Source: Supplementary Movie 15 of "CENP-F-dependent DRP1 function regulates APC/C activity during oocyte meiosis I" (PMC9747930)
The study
The authors remove or overexpress DRP1, a protein best known for mitochondrial fission, in mouse oocytes maturing in culture, and test whether it affects the metaphase-to-anaphase transition of meiosis I. The APC/C is the ubiquitin ligase that marks cyclin B1 and securin for destruction; APC2 is one of its catalytic subunits.

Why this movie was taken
It is one of three cyclin B1 conditions filmed for comparison: control, Apc2 mRNA, and Apc2 plus Drp1 mRNA. This one is the double injection. A single live oocyte (B6D2F1 mouse) is shown in one panel. Green is eGFP-cyclin B1, expressed from injected mRNA; its brightness reports the amount of tagged cyclin B1. No DNA, spindle or membrane marker is shown. Confocal imaging, ×40 objective. The printed clock is h:m after nuclear envelope breakdown, from 00:30 to 13:00; about 27 distinct frames suggest roughly 30 min steps (not stated). No scale bar is visible in the frames supplied.

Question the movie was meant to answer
How does the eGFP-cyclin B1 signal behave over time in an oocyte overexpressing both APC2 and DRP1?

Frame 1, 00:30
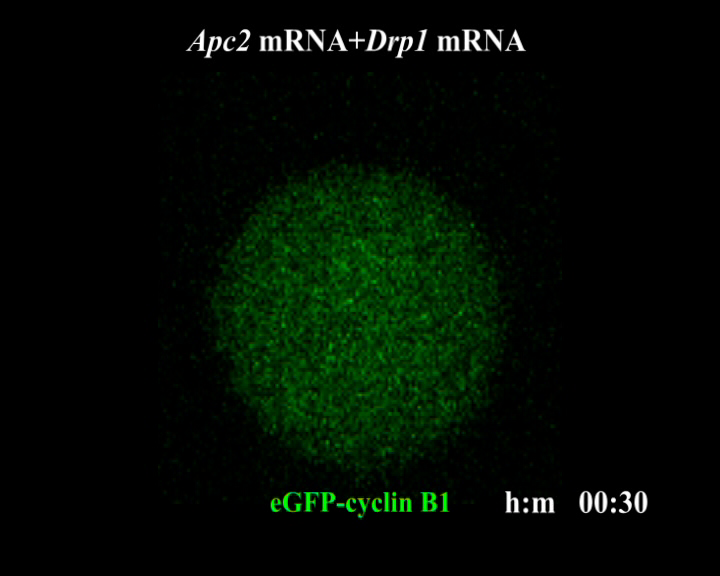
The oocyte is a very large cell that has just left its long prophase arrest and entered meiosis I. Cyclin B1 binds and activates CDK1, and this kinase drives nuclear envelope breakdown and then the hours of spindle assembly. In mouse oocytes generally, cyclin B1 keeps being translated through prometaphase while the spindle checkpoint restrains the APC/C. Once the chromosomes are properly attached, the APC/C ubiquitinates cyclin B1 and securin, CDK1 activity falls, separase is freed, homologous chromosomes part and a polar body is extruded. The level of tagged cyclin B1 is therefore a balance between synthesis from injected mRNA and destruction. This oocyte also carries extra APC2, which might strengthen destruction, and extra DRP1, whose influence on that step is being tested.

Half an hour after breakdown, the oocyte holds a low but clear pool of eGFP-cyclin B1 through the whole ooplasm, already about 1.3 times denser around the cell centre than in the outer ooplasm. The dense zone is uneven and has no sharp nuclear outline, which fits a dissolved envelope; it may be cytoplasm once packed around the nucleus, although greater optical depth also brightens a cell's middle and the fine speckle is mostly detector noise. The cell is a single rounded body with no polar body in view, as expected this early. One frame cannot tell whether cyclin B1 is accumulating or being degraded.

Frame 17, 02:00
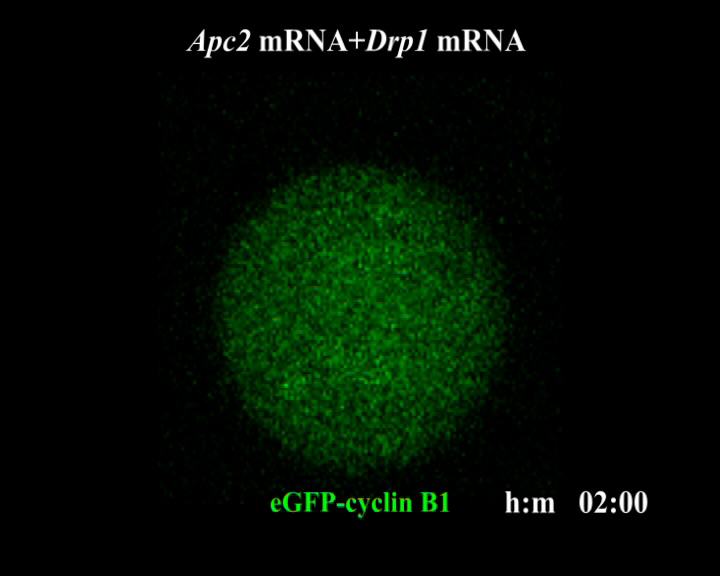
The oocyte is making eGFP-cyclin B1 faster than it destroys it: over these ninety minutes the mean signal climbs by roughly a quarter across the whole ooplasm, rising at every time point. The steady, cell-wide rise fits continued translation of the injected mRNA, though slow maturation of the eGFP fluorophore could contribute. A focus shift is a poor explanation, because the cell outline hardly changes.

At two hours, a mouse oocyte is normally in early prometaphase, with microtubules gathering around the chromosomes and few stable kinetochore attachments. The spindle checkpoint should therefore still be restraining the APC/C. The absence of any net fall means that extra APC2 and DRP1 have not driven early, wholesale loss of cyclin B1; slow turnover hidden beneath synthesis remains possible.

The tagged cyclin stays richer in the central zone, which by one and a half to two hours reads as two broad lobes with a slightly dimmer gap between them. A small patch about two thirds of the way out to the cortex also stays in one place. Both were there at half an hour, before a bipolar spindle is normally built, so they more probably reflect how the cytoplasm is organised than a finished spindle. The oocyte remains one rounded cell.

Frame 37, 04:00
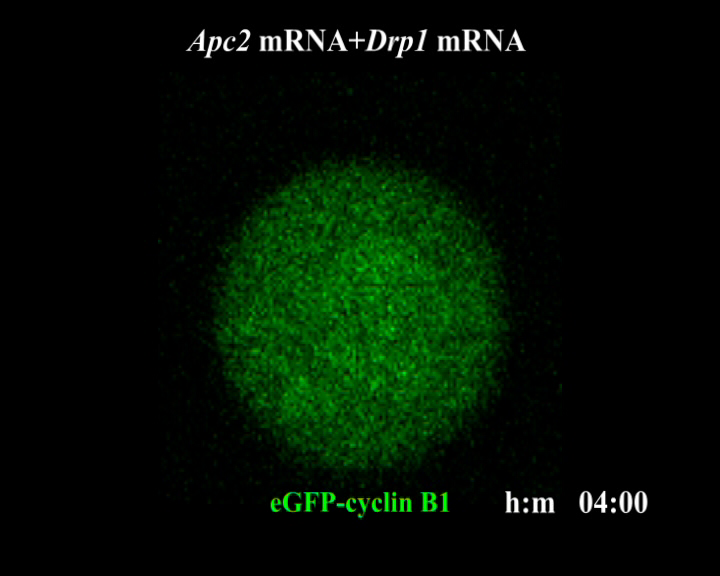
The oocyte is still gaining eGFP-cyclin B1, so translation of the injected mRNA probably continues to outpace destruction. The ooplasm brightens by about a fifth between two and four hours, in steady steps with no dip that would suggest a burst of proteolysis. Oocytes normally use this window to organise microtubules into a bipolar spindle while CDK1 activity stays high, and many kinetochore attachments are still being corrected. A checkpoint that holds the APC/C in check would explain the rise, even with extra APC2 and DRP1 present, although whether the injected APC2 joins working complexes cannot be seen here.

The tagged cyclin keeps the same central enrichment, no stronger relative to the ooplasm than at two hours, while the whole pool grows around it. It is therefore not being freshly recruited there in step with spindle assembly. In the control and Apc2-only oocytes of this series, tagged cyclin forms a ring around a dimmer middle, so this zone more probably marks cytoplasm around the chromosomes and forming spindle than spindle fibres. Other studies describe endoplasmic reticulum ringing this region after breakdown (PMC3637269) and mitochondria gathering there as the spindle assembles (PMC6959240), but no organelle or tubulin marker tests that here. The oocyte remains undivided.

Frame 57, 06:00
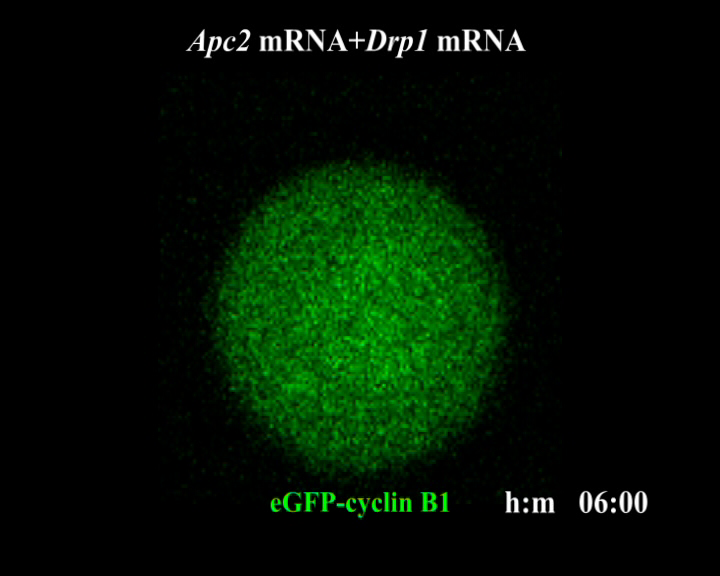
The oocyte keeps accumulating eGFP-cyclin B1, so synthesis probably still outweighs destruction six hours after nuclear envelope breakdown. The ooplasm gains a further fifth between four and six hours, spread through the whole interval, with no fall. In mouse oocytes generally, a bipolar spindle is established by now, and cyclin B1 destruction begins about three hours before anaphase (PMC6416240). This cell therefore shows no sign yet of the strong APC/C activity that would lower CDK1 activity. Checkpoint inhibition could explain that even with extra APC2, as could synthesis outpacing a partly active APC/C. The Apc2-only oocyte of the series has already stopped accumulating and turned downward by six hours, so this cell is now departing from it.

The broad central enrichment persists in the same place and never sharpens into a spindle, so the spindle reading stays tentative. The small patch nearer the cortex also holds its position, about a fifth to a third brighter than cytoplasm at the same depth. It is a stable feature of the cell, perhaps a local cyclin pool or a gap between organelles, which this marker cannot distinguish. The oocyte remains undivided.

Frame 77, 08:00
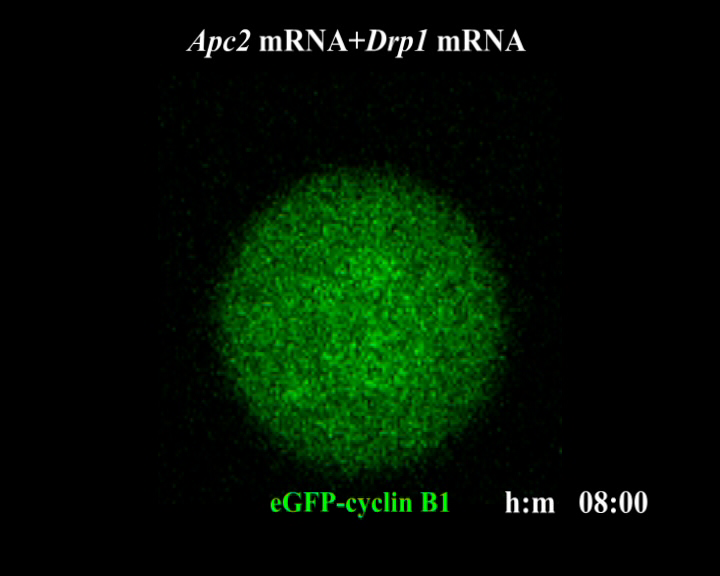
The oocyte has nearly stopped gaining eGFP-cyclin B1. Between six and eight hours the ooplasm brightens by only about three per cent, after gaining about a fifth in each of the two preceding two-hour intervals. Synthesis and loss now look roughly balanced. Destruction may have begun to match translation, or translation may be slowing as the injected mRNA decays; photobleaching could also hide a small continuing gain.

In mouse oocytes generally, cyclin B1 is often falling by this stage as checkpoint inhibition of the APC/C eases. This cell shows no such decline and no polar body, so CDK1 activity is probably still high and anaphase has not visibly begun. The control oocyte is likewise still at its highest level at eight hours, so this is not yet a delay relative to it. The Apc2-only oocyte has by now lost about three quarters of its peak signal, so the clearance seen with extra APC2 is absent here. That difference fits DRP1 opposing APC2, although it rests on one cell of each kind.

The central enrichment still reads as two vague lobes with a slightly dimmer gap. They may be parts of the ring-like zone seen in the companion oocytes, and are too indistinct to identify as spindle poles.

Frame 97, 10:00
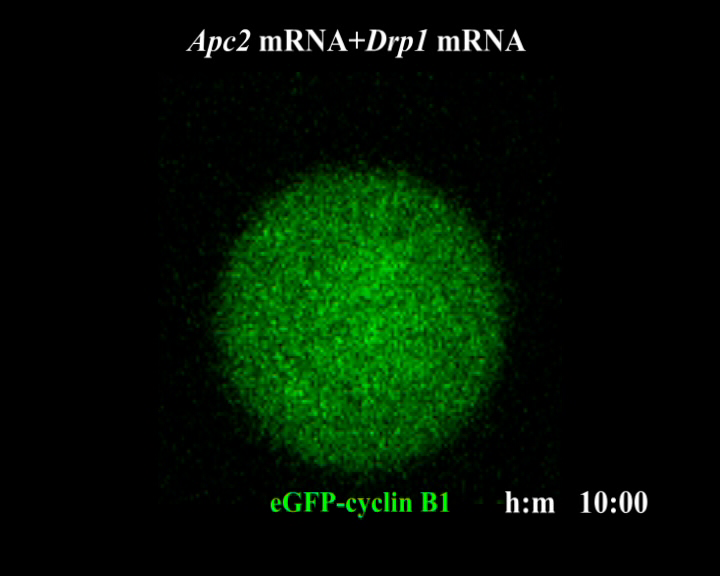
The oocyte resumes a slow gain in eGFP-cyclin B1 and reaches its highest level so far: from eight to ten hours the ooplasm brightens by about seven per cent, to roughly double the starting level, and the cell extrudes no visible polar body. In mouse oocytes generally, the first polar body appears roughly eight to eleven hours after nuclear envelope breakdown, preceded by a clear loss of cyclin B1. Seeing no such loss by ten hours suggests that APC/C activity has not overtaken synthesis and that CDK1 probably remains active. Persistent checkpoint signalling, weak APC/C activity, or reporter translation that masks destruction would all fit. The control oocyte has lost about a quarter of its peak by this time, so this cell now lags behind the control as well as behind the Apc2-only oocyte.

The central enrichment still reads as two lobes through much of the interval, then more like one continuous patch at ten hours. Its recurrence argues against pure detector noise, but the spindle reading gains little. A meiosis I spindle normally migrates to the cortex before anaphase, and this enrichment shows no clear shift that way, although movement along the optical axis would be missed.

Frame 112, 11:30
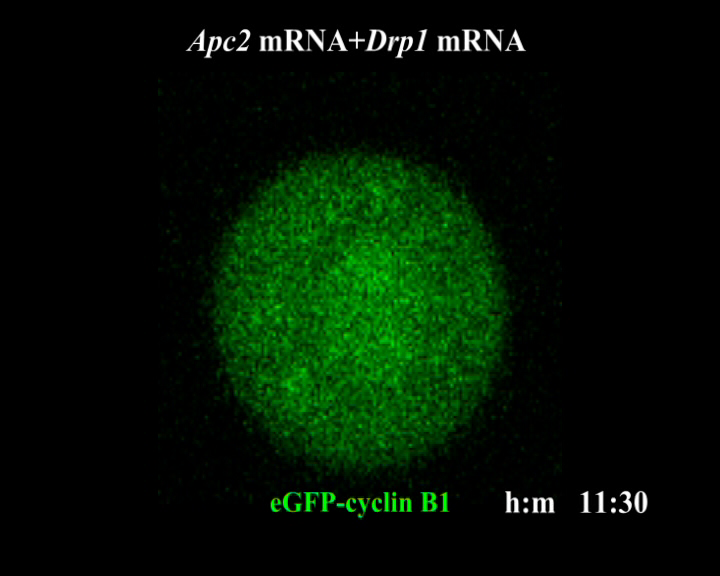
The oocyte has begun to lose eGFP-cyclin B1, but slowly: the mean signal falls at every time point after ten hours and is about thirteen per cent down by eleven and a half. Destruction has probably edged past synthesis, perhaps as the injected mRNA runs down. Photobleaching can add to the decline, though it did not prevent hours of net gain under the same imaging. The oocyte's outline also widens by about three per cent in radius, so swelling, flattening or a changed focal plane may account for part of the dimming. No wholesale APC/C-driven destruction has taken place. The companion oocytes show what that looks like: the control lost about two fifths of its peak over three hours, and the Apc2-only cell about three quarters in two and a half.

The oocyte has no visible polar body or cleavage furrow, and CDK1 probably remains active enough to hold it in meiosis I. As the surrounding ooplasm dims, the central enrichment stands out more and its two lobes join into one elongated zone. The small patch nearer the cortex stays where it was. Neither shows a clear move toward the cortex, so spindle migration remains unsupported.

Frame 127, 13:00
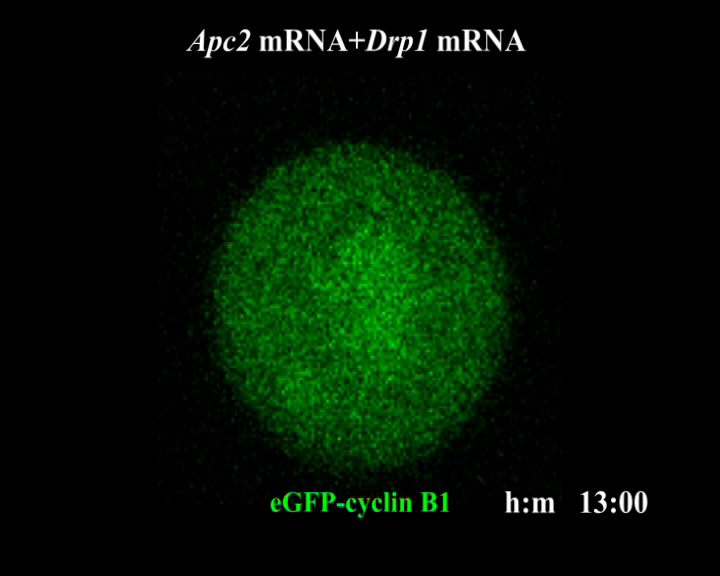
The oocyte ends the recording still holding most of its eGFP-cyclin B1, with no visible polar body or furrow. From 11:30 to 13:00 the mean falls only about five per cent more and the decline slows, so it has not grown into the steep loss that normally precedes anaphase I. Destruction may slightly exceed synthesis, but bleaching would look the same, and the cell outline is still widening a little. CDK1 probably remains active, and the cell is probably still in meiosis I, though a polar body outside this optical plane would be missed.

Across the movie, the tagged cyclin roughly doubled by ten hours, then lost about a sixth. The Apc2-only oocyte, by contrast, lost most of its cyclin by eight hours and was extruding a polar body by about nine. Extra APC2 alone can therefore go with fast clearance, and its absence here fits DRP1 opposing APC2. Excess cyclin B1 can itself delay or arrest mouse oocytes in meiosis I (PMC6416240), but the Apc2-only oocyte also received the reporter and divided; actual reporter amounts in the two cells are not calibrated.

The central enrichment is now at its strongest relative to the ooplasm, because the outer ooplasm dims while the centre hardly does. It stays elongated and central, compatible with cyclin around an unmigrated spindle but not proof of one.

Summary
Cyclin B1 activates CDK1, which holds the oocyte in meiosis I until the APC/C, released from the spindle checkpoint, marks cyclin B1 and securin for destruction. The eGFP-cyclin B1 level therefore reports synthesis from injected mRNA minus destruction. At 00:30 the oocyte held a low pool, already denser near the cell centre. Through 02:00, 04:00 and 06:00 it accumulated steadily, by about a fifth to a quarter per interval, so synthesis outpaced destruction. The gain almost stopped between 06:00 and 08:00, then crept to a maximum at 10:00, about twice the starting level. By 13:00 the mean had fallen by about a sixth while the cell outline widened slightly, and it was still well above 00:30. A broad central enrichment and a small patch nearer the cortex were present throughout and never clearly moved. The oocyte showed no furrow or polar body. It probably kept CDK1 active and stayed in meiosis I, although a polar body outside the optical plane would be missed.

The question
In this oocyte, eGFP-cyclin B1 roughly doubles by 10:00 and then declines slowly, without the steep fall that normally precedes anaphase I. The movie answers the descriptive question clearly for one cell: 00:30, 04:00 and 06:00 show the rise, 10:00 the maximum, and 13:00 the retained signal. The late decline is sustained, but bleaching, focus or a widening cell could supply part of it. Set beside the companion movies, the difference is large: the control oocyte lost about two fifths of its peak between 08:00 and 11:00, and the Apc2-only oocyte about three quarters between 05:30 and 08:00, with a polar body by about 09:00. A Drp1-only oocyte from another experiment of the paper also kept most of its cyclin. This fits DRP1 limiting APC2-driven destruction. Strong reporter translation, persistent checkpoint signalling, or injected APC2 that never joins working complexes are not excluded, because each movie shows one cell and neither reporter dose nor APC/C activity is measured.

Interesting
The central enrichment stands out more against the ooplasm at 13:00 than at 00:30, mainly because the outer ooplasm dims after 10:00 while the centre hardly does. Cyclin B1 may be lost more slowly there, or be held by structures around the spindle. In the control and Apc2-only oocytes the zone is a ring around a dimmer middle, which argues for cytoplasm around the spindle rather than spindle fibres. Confidence is high that the enrichment is real and low for the cause. Tubulin, DNA and organelle markers, and a free fluorescent protein as a volume control, would test it.

That enrichment stays central at 13:00, when a meiosis I spindle has usually reached the cortex. Spindle migration may have failed. Reducing DRP1 clusters mitochondria around the spindle and blocks migration (PMC6959240), but here DRP1 is increased, and in the Drp1-only oocyte a similar zone did shift to the cortex, so extra DRP1 alone is a weak explanation. Confidence is low, since movement in depth is invisible. Three-dimensional imaging of spindle, actin and mitochondria, with a GTPase-dead DRP1, would help.

A small patch nearer the cortex stays in one place from 00:30 to 13:00, about a fifth to two fifths brighter than cytoplasm at the same depth. It could be a local cyclin pool or a region poor in organelles. Confidence is high that it persists and low about its identity. Organelle dyes and photobleaching recovery could distinguish these.

